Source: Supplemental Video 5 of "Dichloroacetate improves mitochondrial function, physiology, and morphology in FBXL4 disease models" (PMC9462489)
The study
The authors characterise C. elegans and zebrafish mutants, and patient fibroblasts, as models of a human mitochondrial disorder caused by variants in FBXL4, and use them to test candidate drugs. The worm strain fbxl-1(ok3741) carries a homozygous 707-base-pair deletion in the worm counterpart of the gene.

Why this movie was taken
It is part of the swimming test. Five fbxl-1(ok3741) worms, day 1 of adulthood, were placed in a drop of liquid on a glass slide and filmed under a dissecting microscope; the large rounded outline is taken to be the drop's edge. The activity of all five together was scored from pixel changes in software. A companion movie shows N2 wild-type worms. No drug treatment is mentioned. Single panel, transmitted light, no fluorescent marker. Recordings are described as 1 minute long; frame interval, clock and scale bar are not given in the frames. The corner text is a video-software watermark. The genotype is not printed and comes from the caption.

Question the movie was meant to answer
How do fbxl-1(ok3741) worms move in liquid, and how does this compare with wild type?

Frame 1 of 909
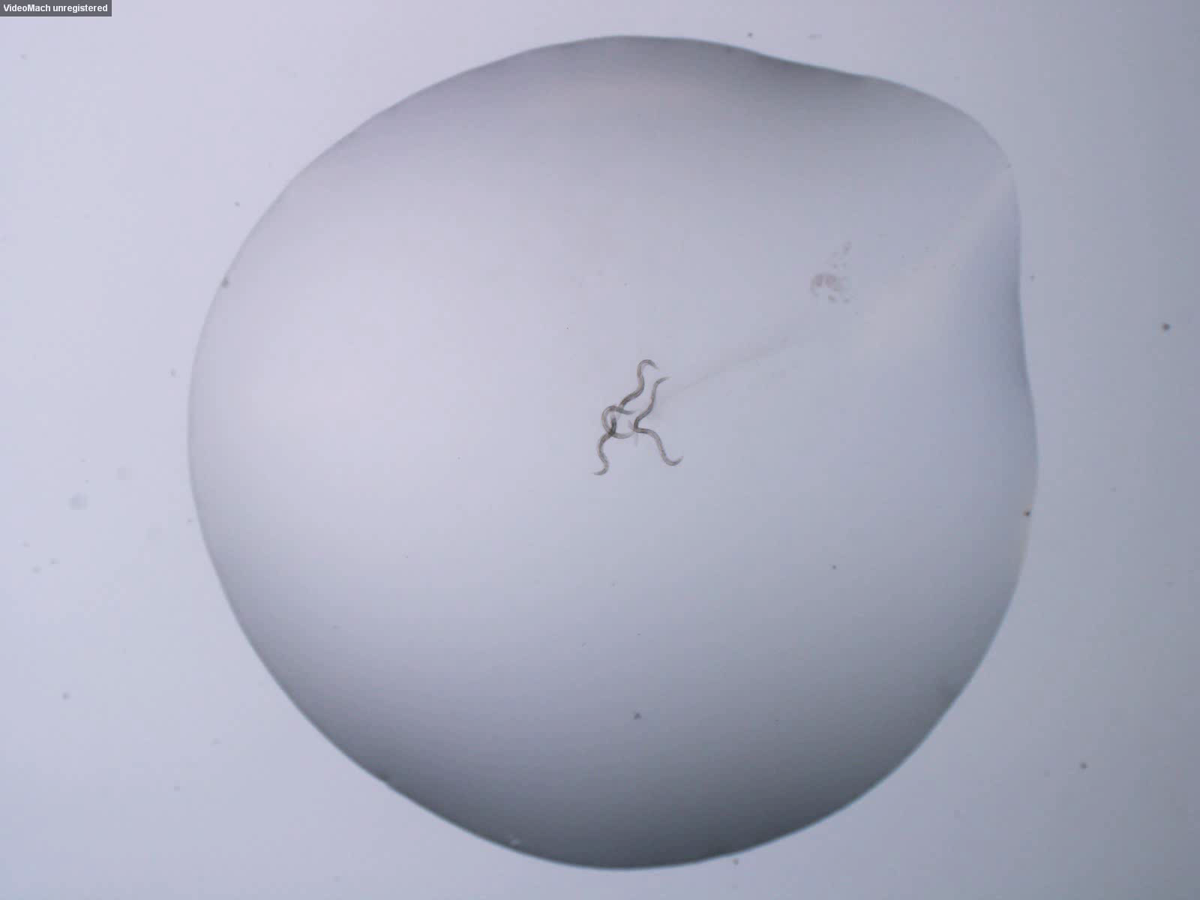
Each of these fbxl-1(ok3741) adults swims by bending its body from side to side. Cholinergic motor neurons contract the body-wall muscle on one side, dorsal or ventral, while GABA neurons relax the opposite side, and the alternation travels along the body as a wave. In other work, wild-type adults in liquid thrash at roughly one and a half to two cycles per second, mostly in C-shaped bends. Muscle and neurons need a steady ATP supply for this, much of it from mitochondria. Mammalian FBXL4 is a mitochondrial F-box protein that restrains mitophagy, so its loss depletes mitochondria and weakens respiration; the worm gene probably acts similarly. The swimming test therefore asks whether this deletion limits sustained neuromuscular output.

At the start, the worms lie together near the middle of the drop, crossing one another so that five cannot be counted with confidence. Their bodies are curved, several into S shapes with hooked ends, so the muscles are holding bends rather than lying slack and straight. Faint doubled outlines where they overlap suggest that some were moving during the exposure. The clustering probably reflects how they were transferred. One frame cannot show beat rate or weakness, and contact between bodies could itself hinder swimming.

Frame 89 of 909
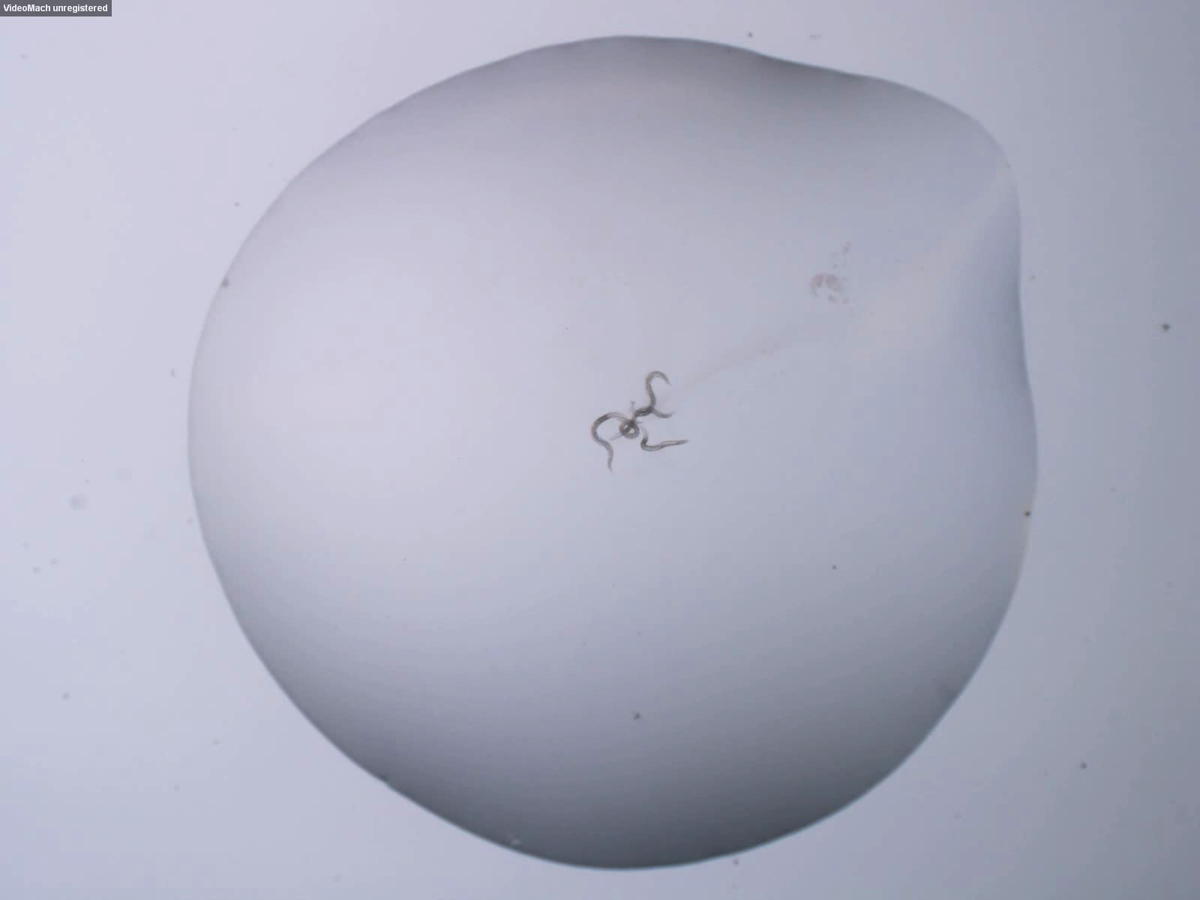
The fbxl-1(ok3741) worms keep their motor circuit active but slow: every body that can be traced takes up new bends over this interval, about six seconds if the file spans the stated minute, yet the free ends pass through only a few swings. Wild-type worms in the companion movie complete a cycle in about half a second. One worm near the middle goes from curled to nearly straight within about three seconds, and by the end a tight ring has formed at the centre of the group, while its neighbour on the outer side now holds a broad C. Body-wall muscle can therefore still contract strongly and release, so the deletion has not caused paralysis, but the switch from one side to the other is delayed.

The ring could be one worm curling on itself, with contraction on one side outlasting the switch to the other, or two bodies crossing; contact between the worms makes these hard to separate. The group has barely moved through the drop, probably because slow strokes give little thrust and entangled bodies cancel what there is.

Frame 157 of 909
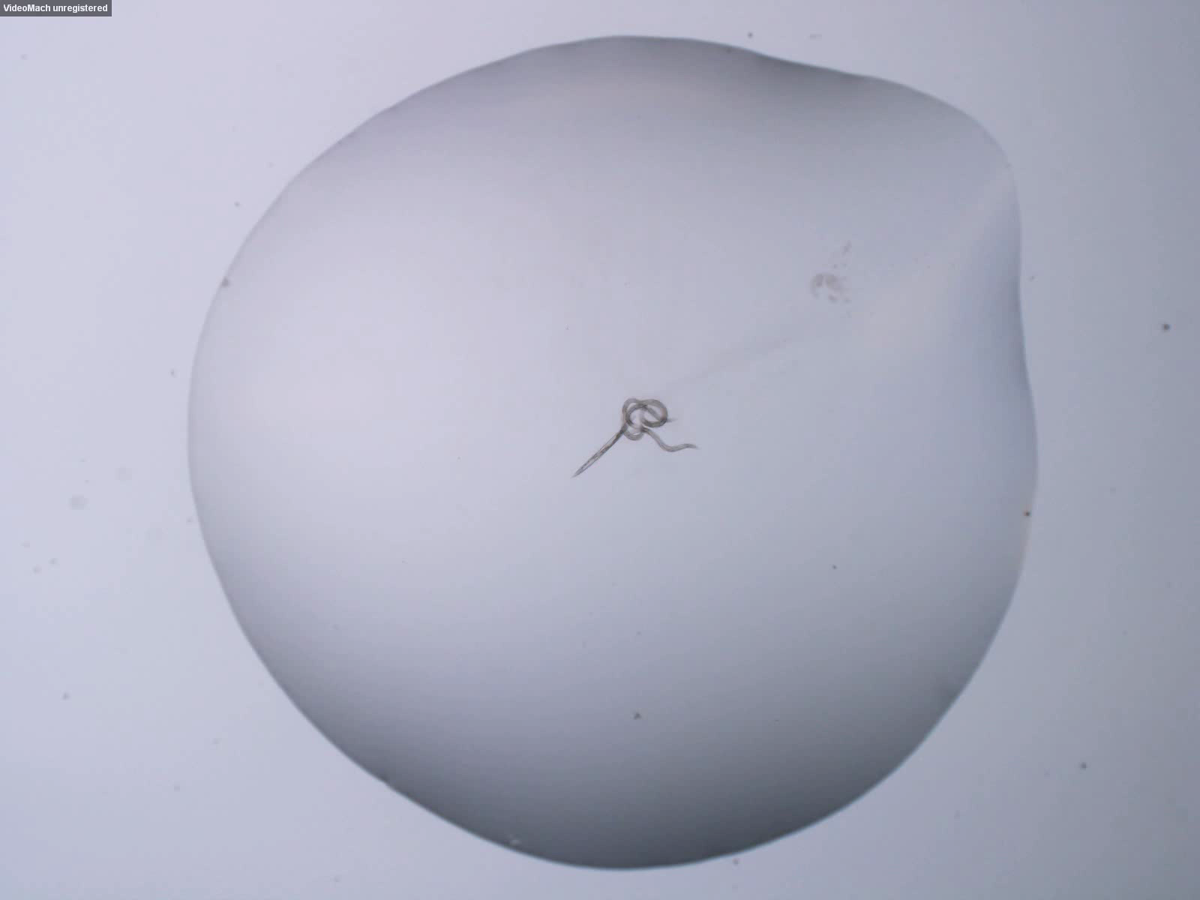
The fbxl-1(ok3741) worms keep switching muscle contraction from one side to the other, slowly, about four and a half seconds on by the same estimate. The tight ring at the centre folds and opens early and larger loops form later, so it was not a fixed contracture. The worm on the outer side passes from a broad C through changing S bends to almost straight, while the one at the far end of the group uncurls, arches and ends folded into the loops.

Output looks uneven: the free part of the lower worm shifts from a hook to a shallow wave, then changes little for about three seconds, long enough for several wild-type cycles. It drifts without completing a full stroke, so this is slow bending, through weaker drive or restraint by its neighbours. The straight body may be between bends, with little net contraction on either side, or rolled so that it bends toward the viewer. The worms remain tangled, so mechanical hindrance still cannot be separated from an energy deficit caused by the deletion.

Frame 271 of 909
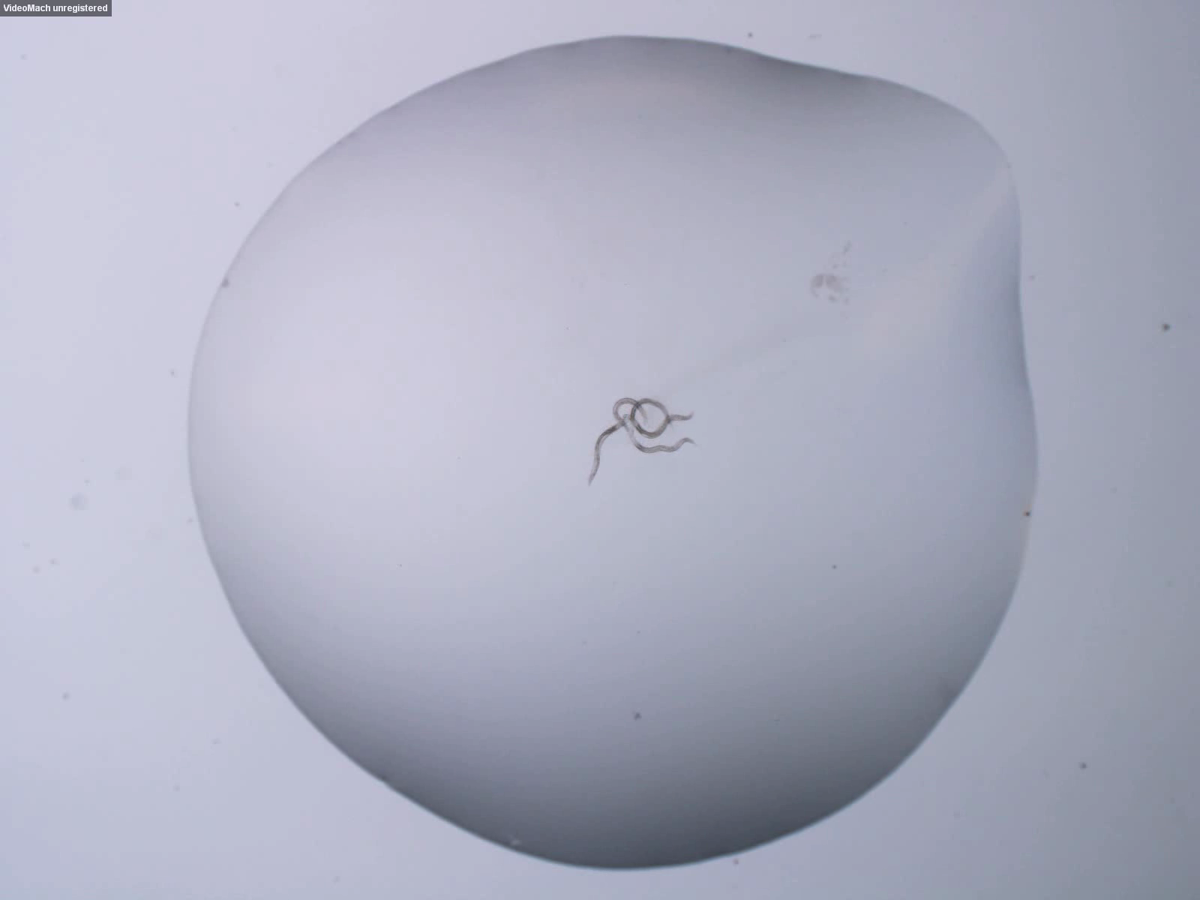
The fbxl-1(ok3741) worms keep bending through about seven and a half more seconds, but their bodies stay linked at a common centre. The straight outer worm bends again early, passes through a deep S and ends in a shallow one, so its straightness was a passing posture, not loss of muscle drive. Loops at the centre open, then a small ring forms on the outer side, stays closed for nearly a second and opens into a single hooked body end. One worm therefore probably curled on itself, with one-sided contraction held longer than a whole wild-type stroke. Two larger loops appear afterwards, which may be crossing bodies.

The lower worm swings its free part down and back only slowly, about once in two seconds or longer, so its drive still looks low. Several free parts hold S waves. In other work, mechanical load shortens the bending wave through proprioceptive feedback, but unhindered wild-type swimmers in the companion movie also pass through S shapes, so shape alone does not show load. The slowness is present from early in the film and does not worsen here, which argues against progressive fatigue.

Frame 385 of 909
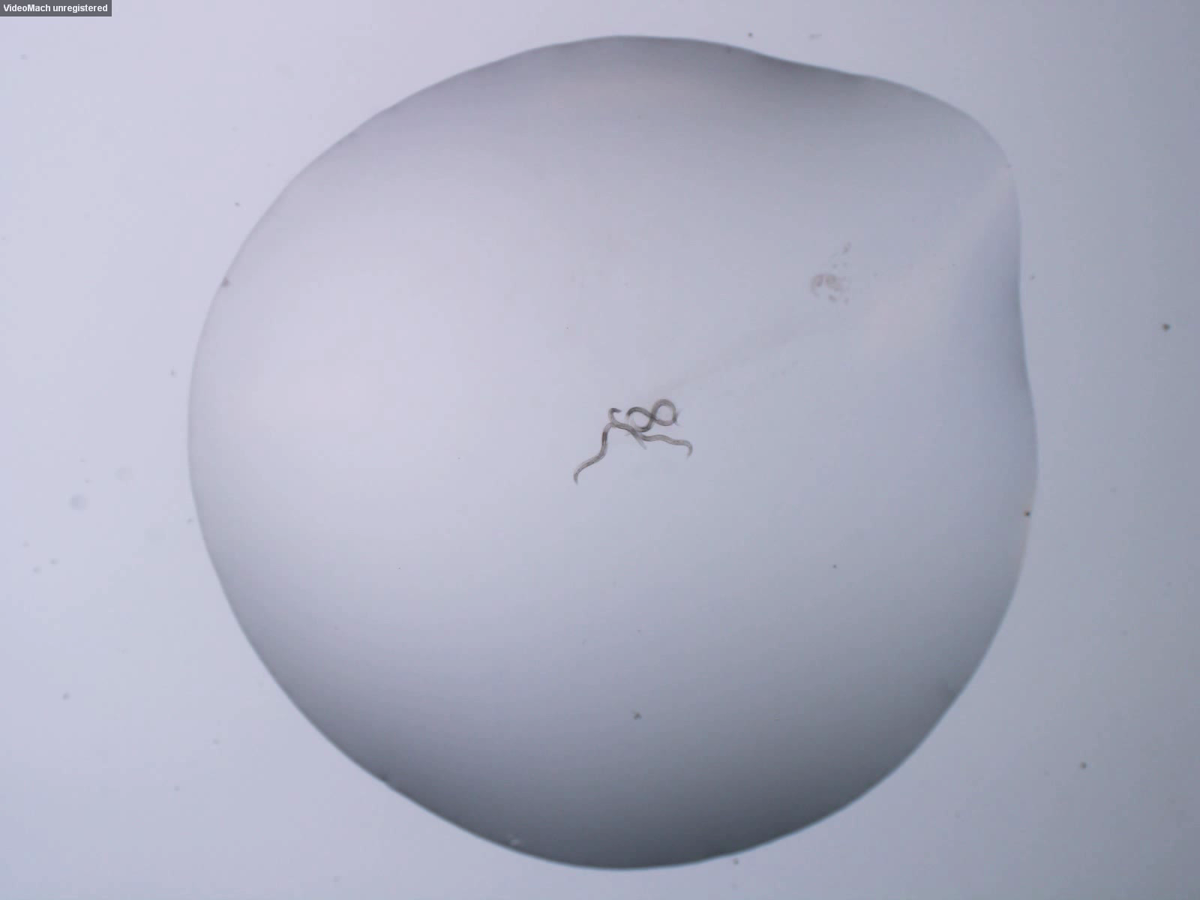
The fbxl-1(ok3741) worms keep bending for about seven and a half more seconds, and their tangle loosens without coming apart. Near the outer worm, a body end swings free of the centre and winds into a closed ring that lasts nearly a second, then opens into a hook, straightens, folds and hooks again. The ring opens to a single body end, so this worm curled on itself and then released. The outer worm meanwhile goes from a deep S to nearly straight and back into an S, and the lower worm also straightens and rebends.

The large loops flatten until two bodies appear to lie almost side by side, then a figure-eight forms. That sequence favours two worms crossing as their bends fall out of step, so some loops here are crossings while others are true coils. The group still gains little ground. The outer worm needs roughly two seconds for each full bend and return, several times the half-second wild-type cycle in the companion movie, so its alternation is slow; neighbours' drag may account for part of this. There is no sign that it slows further.

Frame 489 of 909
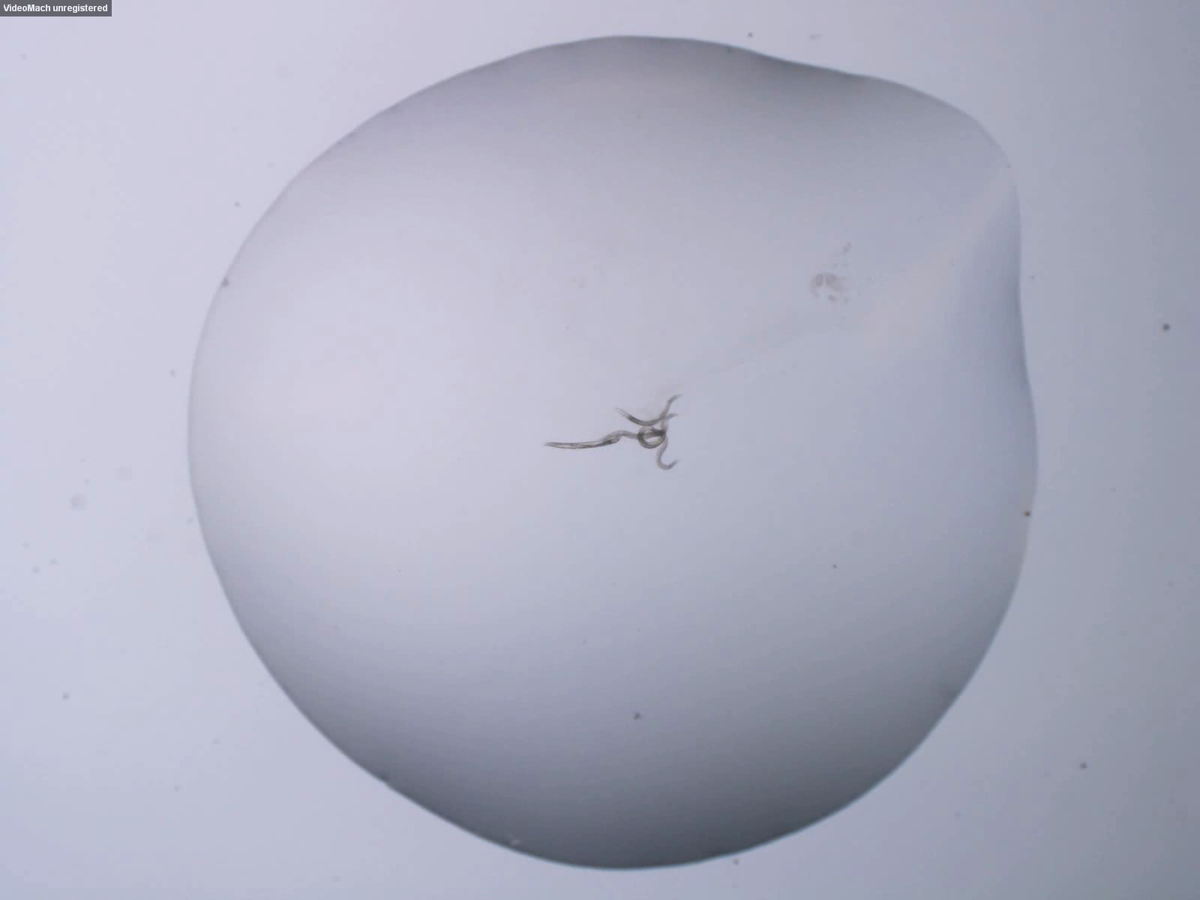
The outer fbxl-1(ok3741) worm comes clear of its neighbours and coils during these seven seconds, the first coil seen in a separated animal. It straightens, bends into an S, opens into a broad C as it parts from the group, then hooks and closes into a ring for roughly 0.7 second, with its loop turning partly edge-on. It uncoils unaided, rejoins the group and ends nearly straight, reoriented by about a quarter turn. Its own one-sided contraction can therefore close the ring without a neighbour holding it, though this coil lasts about as long as the longest rings in the companion wild-type movie, so by itself it is not abnormal.

In the rest of the group the figure-eight collapses into bodies lying nearly parallel in matching shallow S waves, which supports crossing worms for that figure. In other work, closely packed worms bring their undulations into step because bodies in contact block mismatched bends; that probably happens here. The alignment is brief: a loop opens at the inner edge, and by the end a small ring sits at the centre with body ends radiating from it. The doubled outline along the straight worm could be motion or a second body. Large bends persist without clear fatigue.

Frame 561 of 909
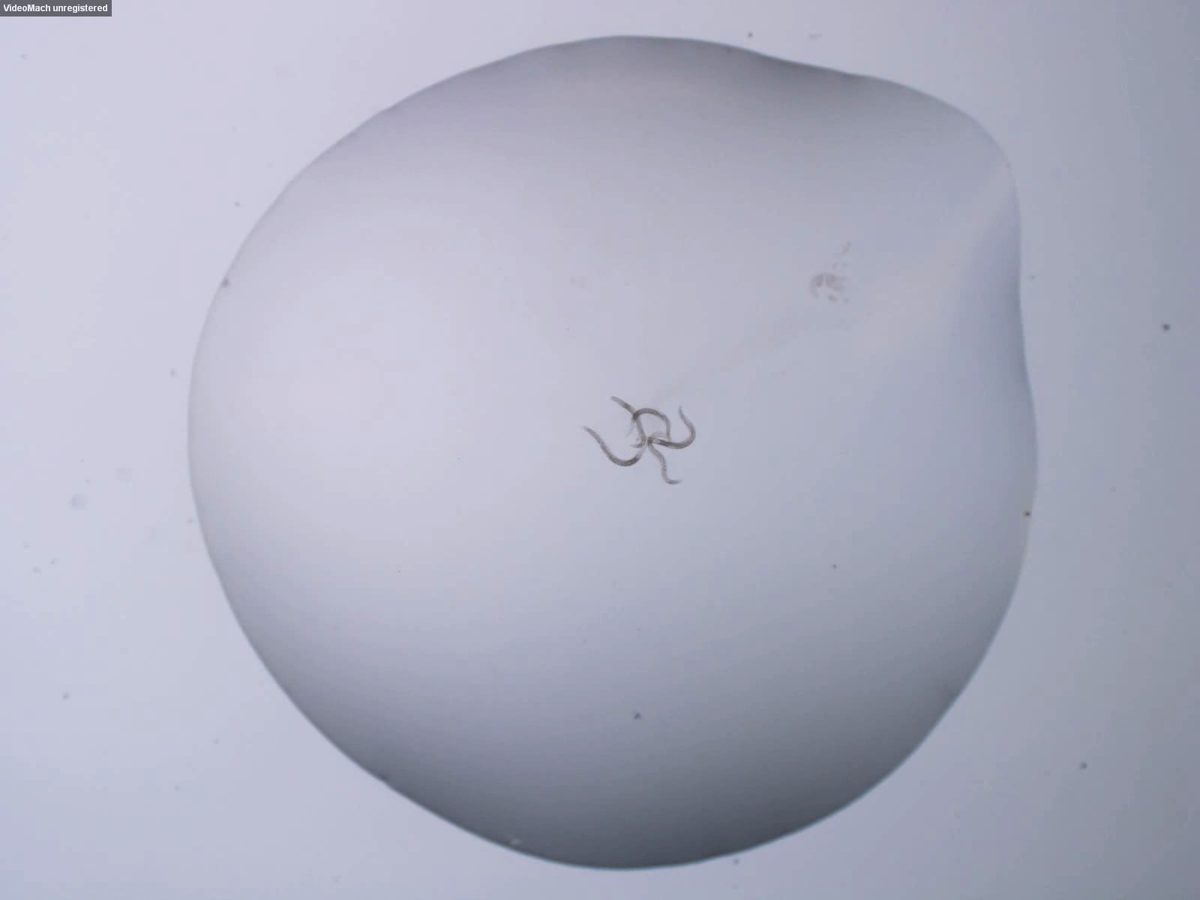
The outer fbxl-1(ok3741) worm settles into a regular beat while the tangle spreads into a looser star still joined near its centre. Its free part swings from arch to opposite bend and back about four times in just over three seconds, roughly 1.2 cycles per second, and ends in a broad J. This is faster than its earlier bending yet still well below the 2 to 2.5 cycles per second of wild-type swimmers in the companion movie. The mutant circuit can therefore run a rhythm, but in this worm at a reduced rate. On the opposite side of the group, another body ends in a deep C.

The lower worm's free part tightens from a hook to an almost closed curl, then opens into a shallow S. The curl releases within about two seconds, which argues against fixed contracture but is slow for one half-stroke. Between these moments two upper bodies briefly nest in parallel arches, probably through contact. Neighbours swim at different rates although all share one drop, so the unevenness probably arises in each animal or from how tightly it is held. Strong bending persists, so there is still no clear fatigue.

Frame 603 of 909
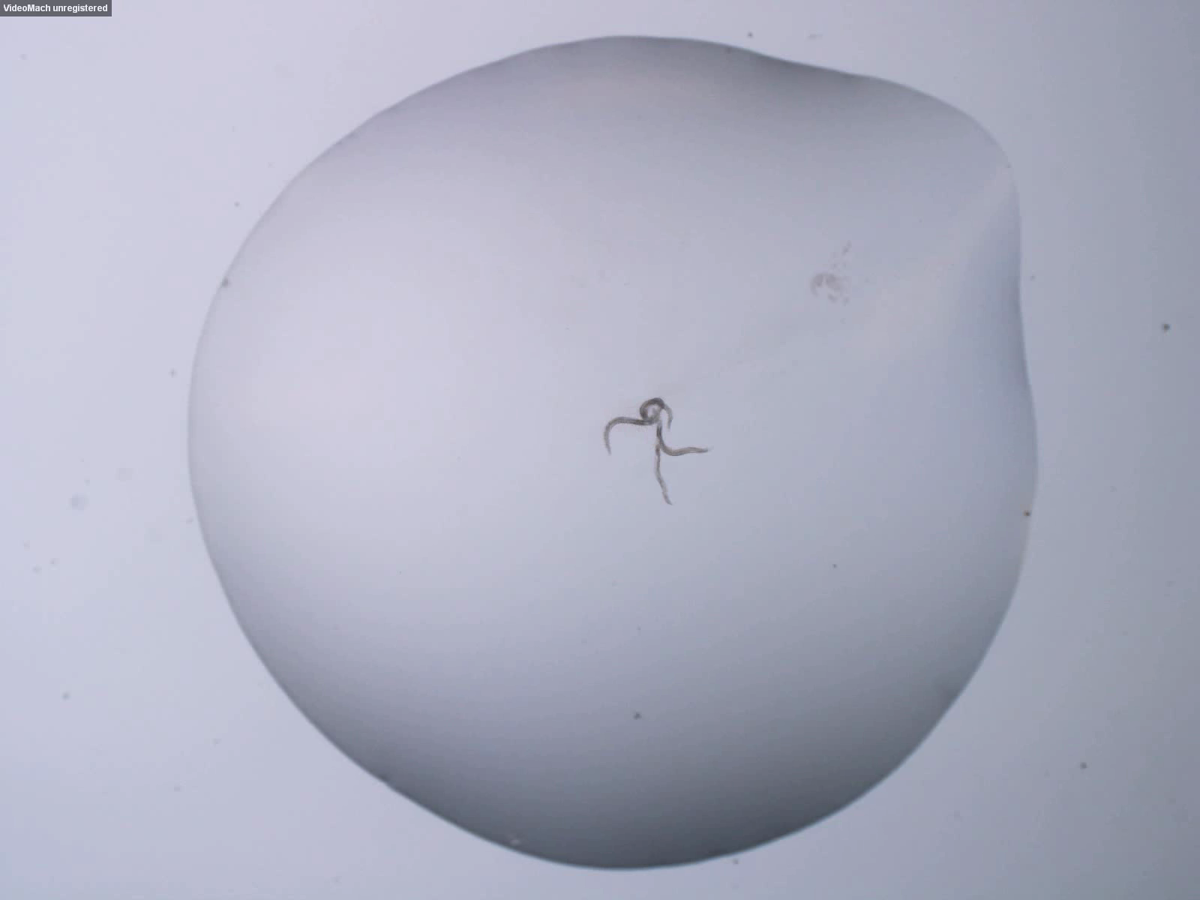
One fbxl-1(ok3741) worm curls into a ring and holds it while its neighbour beats steadily, over nearly three seconds. The body that ended in a deep C winds into a tight ring within about half a second. The ring stays closed for roughly another second and a half, then opens as a body end swings outward into a shallow curve. It can be followed as one continuous hold, not repeated curls, so contraction on one side outlasted a normal stroke, perhaps because the switch to the opposite muscles was delayed or a neighbour pinned the body. Wild-type rings in the companion movie last no more than about 0.7 second.

The outer worm meanwhile swings between arches and opposite bends about four times, close to 1.4 cycles per second, so its side-to-side switching is the quickest in the group though still slower than wild type. The lower worm's free part changes less, mainly losing its hooked tip. A new ring at the upper crossing could be one worm or two. Such uneven output between neighbours argues against a uniform, group-wide fatigue.

